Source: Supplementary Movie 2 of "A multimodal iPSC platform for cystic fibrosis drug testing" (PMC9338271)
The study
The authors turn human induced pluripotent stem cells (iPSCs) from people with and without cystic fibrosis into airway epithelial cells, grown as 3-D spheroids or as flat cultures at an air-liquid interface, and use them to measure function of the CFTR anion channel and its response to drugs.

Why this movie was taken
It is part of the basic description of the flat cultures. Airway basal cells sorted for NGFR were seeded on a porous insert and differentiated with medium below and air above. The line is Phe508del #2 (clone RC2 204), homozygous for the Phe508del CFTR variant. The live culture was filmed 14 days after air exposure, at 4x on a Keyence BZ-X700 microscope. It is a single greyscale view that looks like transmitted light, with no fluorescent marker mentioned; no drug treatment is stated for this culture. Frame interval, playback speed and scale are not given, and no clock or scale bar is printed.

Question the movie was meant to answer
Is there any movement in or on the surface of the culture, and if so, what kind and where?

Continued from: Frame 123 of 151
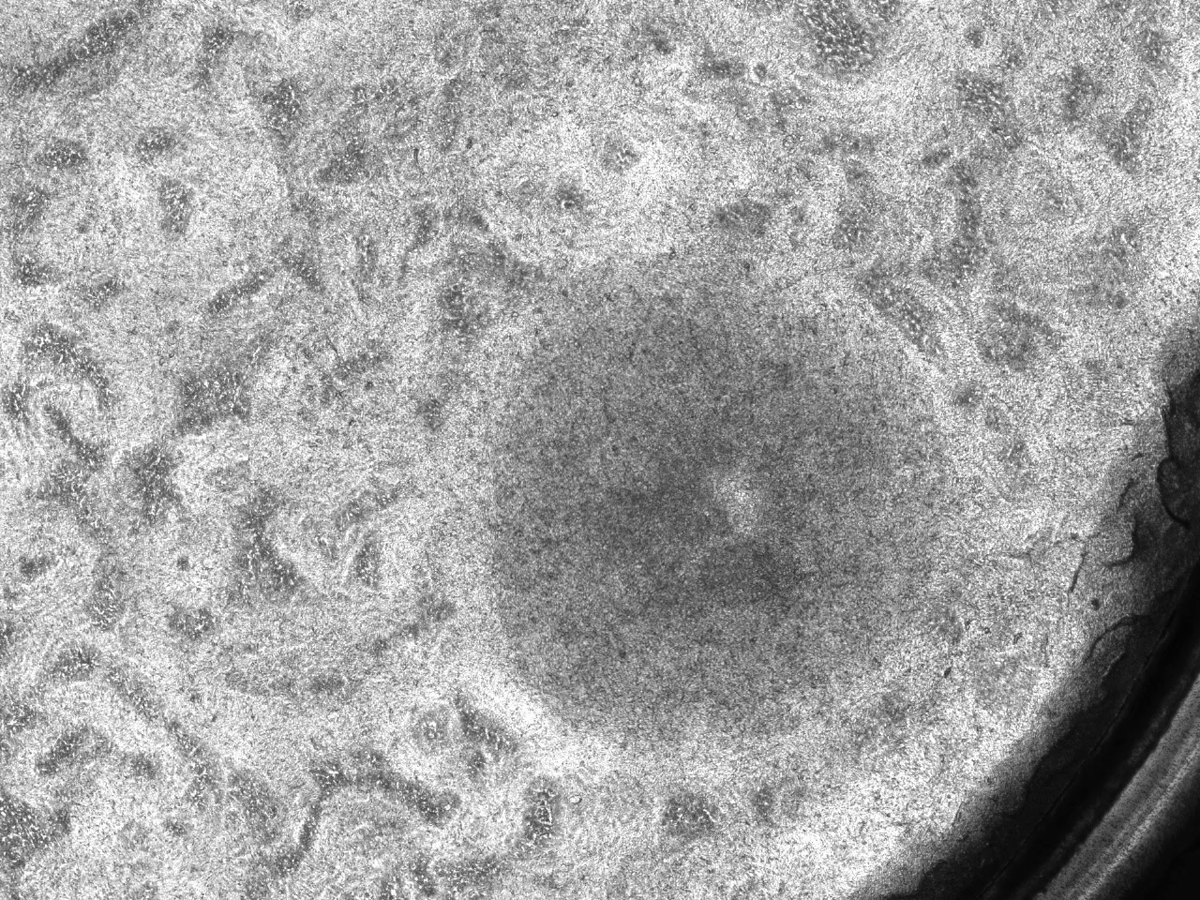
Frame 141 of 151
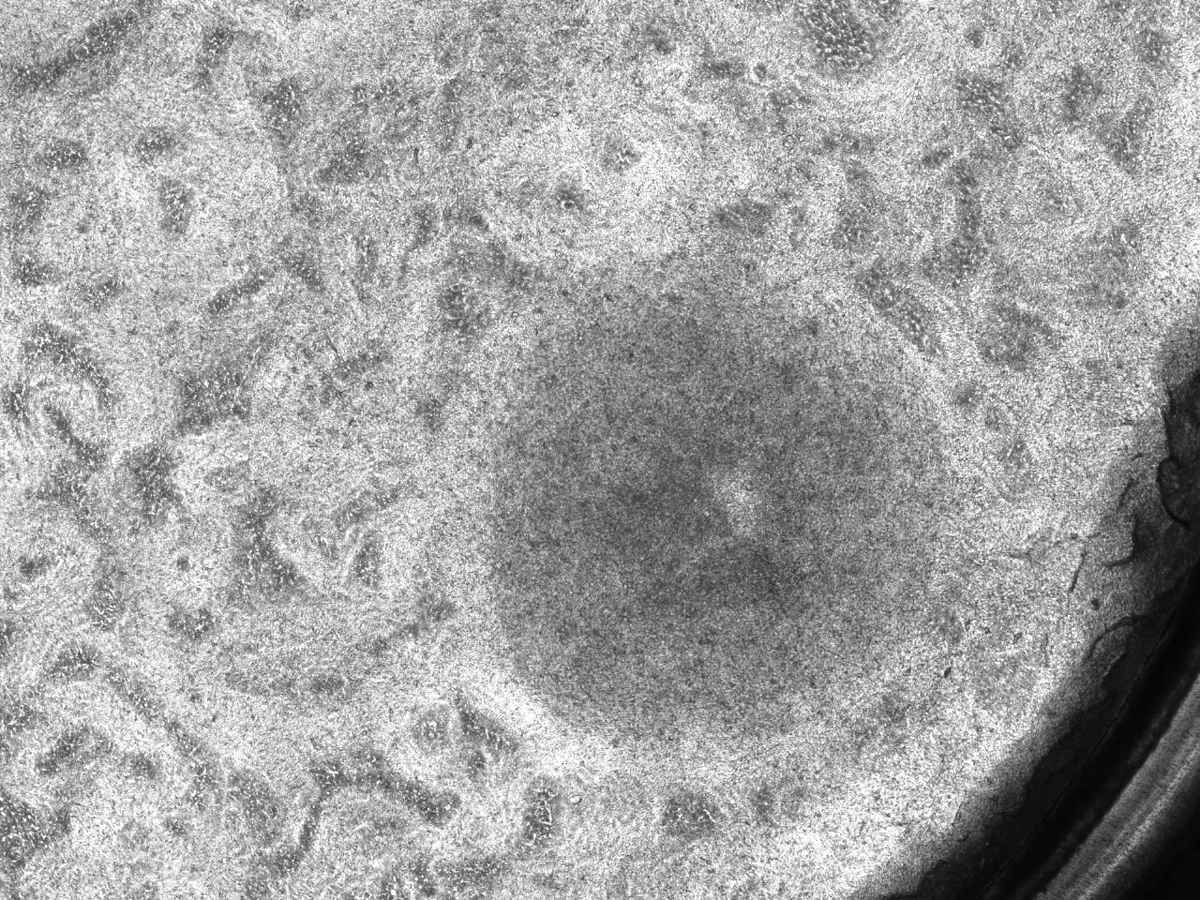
The mucus disc is turning at its full earlier pace again, adding about 2.2 degrees clockwise. The return to the same rate, about the same pivot and inside the same rim, shows that the swirl is a stable state of this surface rather than a passing disturbance. Nearly all trackable specks take part, and none runs backward.

The pale streak has lost contrast but has moved round with the layer, and the darkest part of the dark patch has also shifted clockwise. Stable rotation fits cilia held in a lasting circular order: in other airway cultures hydrodynamic coupling between mucus flow and ciliary direction is linked to such alignment [PMC7242329]. Whether that feedback operates here is a guess. The winding patches and the tissue by the insert wall remain fixed, so the cells serve as a stationary base for the moving mucus. Individual ciliary beats are still below what this view resolves.

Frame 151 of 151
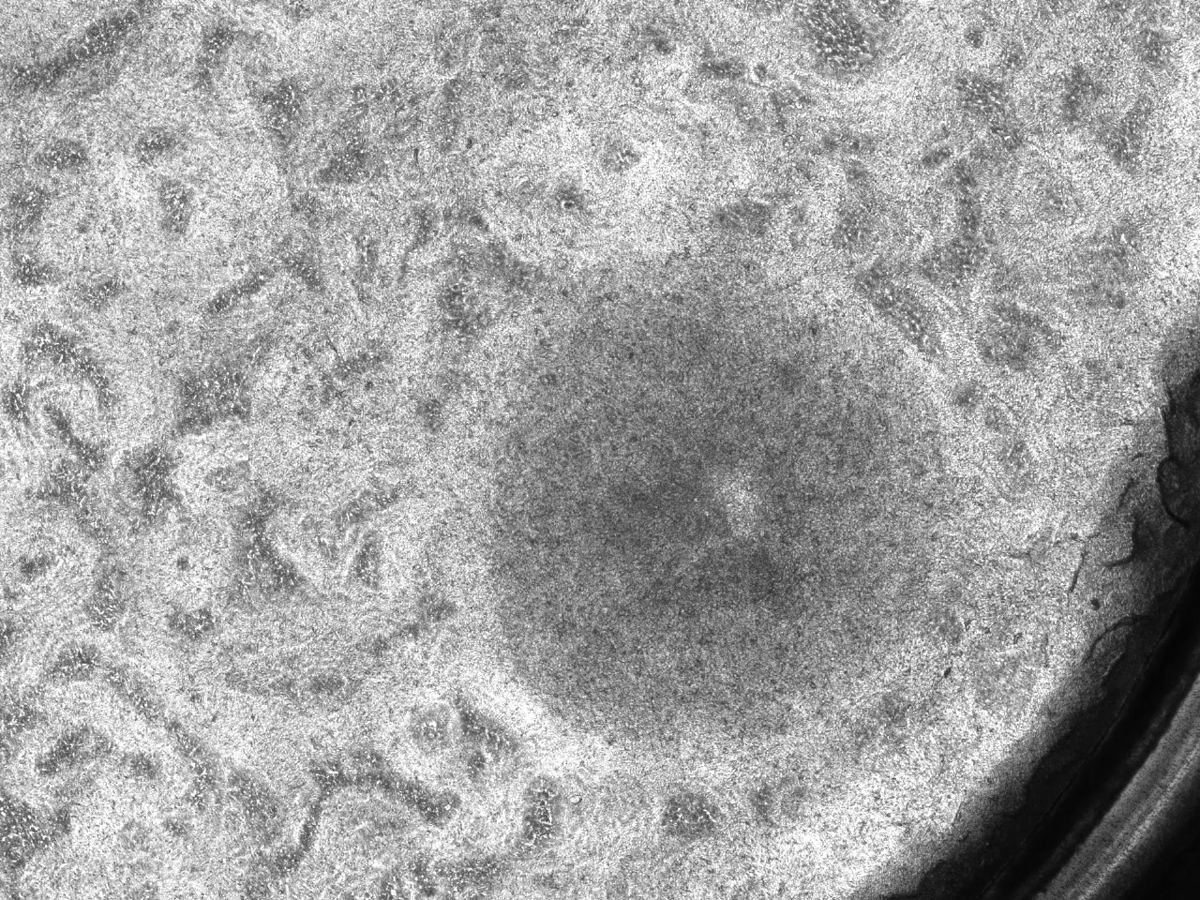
The culture ends the movie with its mucus disc still turning, after about 17.6 degrees of clockwise rotation in all and 1.2 degrees in this last short interval. The rotation never reversed and showed no lasting slowdown. Specks stayed on their arcs, and inner and outer parts of the disc kept nearly the same angular pace, so the layer was carried as a coherent gel around a pivot near the pale centre.

The epithelium is where it began: the winding patches, the tissue at the insert wall and the zone's outline have not moved. The surface moves while the cells do not, which is what a ciliated sheet driving mucus should look like. Steady, confined rotation is hard to explain by passive drainage or by image noise, so ciliary drive is the best explanation even though no cilium is resolved. The answer is a slow, closed mucus swirl in the round zone, with no other mass transport visible elsewhere.

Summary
Airway basal cells rebuild an epithelium on a porous insert. In such cultures generally, secretory cells release mucins, multiciliated cells move the surface layer, and CFTR helps hydrate it. Phe508del CFTR mostly fails to reach the membrane, but this does not remove the ciliary motor. No interval or clock is given, so times are frame numbers.

From frame 1 to 151 the epithelial sheet is continuous and stationary: the winding patches and the tissue at the insert wall do not migrate or contract. Over it, in the broad round zone, a layer of mucus and trapped debris turns slowly clockwise as filmed. It has turned about 4 degrees by frame 38, 11 by frame 91, 14 by frame 123 and 17.6 by frame 151, or about 0.12 degrees per frame. Inner and outer parts turn through nearly the same angle, so it moves like a rigid disc. Sudden steps near frames 95 and 97 and slow progress up to about frame 117 go with uneven and repeated frames, and the average pace hardly changes. The fixed grain of the tissue shows through the moving layer.

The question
Yes, there is movement, and it is a closed clockwise rotation of the surface layer, confined to the round zone, around a pivot close to the pale centre. Specks follow arcs with almost no inward or outward drift, and almost all of them take part. The motion stops sharply at the rim, and no transport is visible elsewhere. This is the pattern known as a mucus hurricane, which other work traces to coordinated ciliary beating [PMC4975472, PMC5799192]. The authors describe abundant beating cilia in all fields of this culture, but the 4x frames do not resolve ciliary beats, so ciliary drive is inferred here from the rotation. Real speed cannot be given without a time interval and scale.

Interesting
The swirl turns as one disc and occupies only part of the insert. A patch of cilia with circular beat order, pushing a cohesive gel, would explain both; such order has been mapped beneath swirls in primary bronchial cultures [PMC5799192]. Confidence: high for rotation, moderate for this cause. Test: film cilia at high speed inside and outside the rim, add beads, then wash off the mucus to see whether the circular order remains.

Mucus is moving although both CFTR copies carry Phe508del. In primary cystic fibrosis cultures, rotational flow is largely lost as surface liquid is depleted, and returns when CFTR is supplied [PMC2705187]. The young culture, remaining liquid, recent handling or other ion channels could keep this layer mobile. Confidence: high that it moves, low on why. Test: compare with the corrected line, measure liquid depth, and follow rotation for days without washing.

The darker patches form winding, speckled ridges outside the zone, and the paler tissue has a curved, whorled grain around some of them. They could be folds, thicker tissue, groups of one cell type or aligned cells. Confidence: high that they are fixed, low on identity. Test: confocal depth stacks with KRT5, MUC5AC, acetylated tubulin and cell borders.

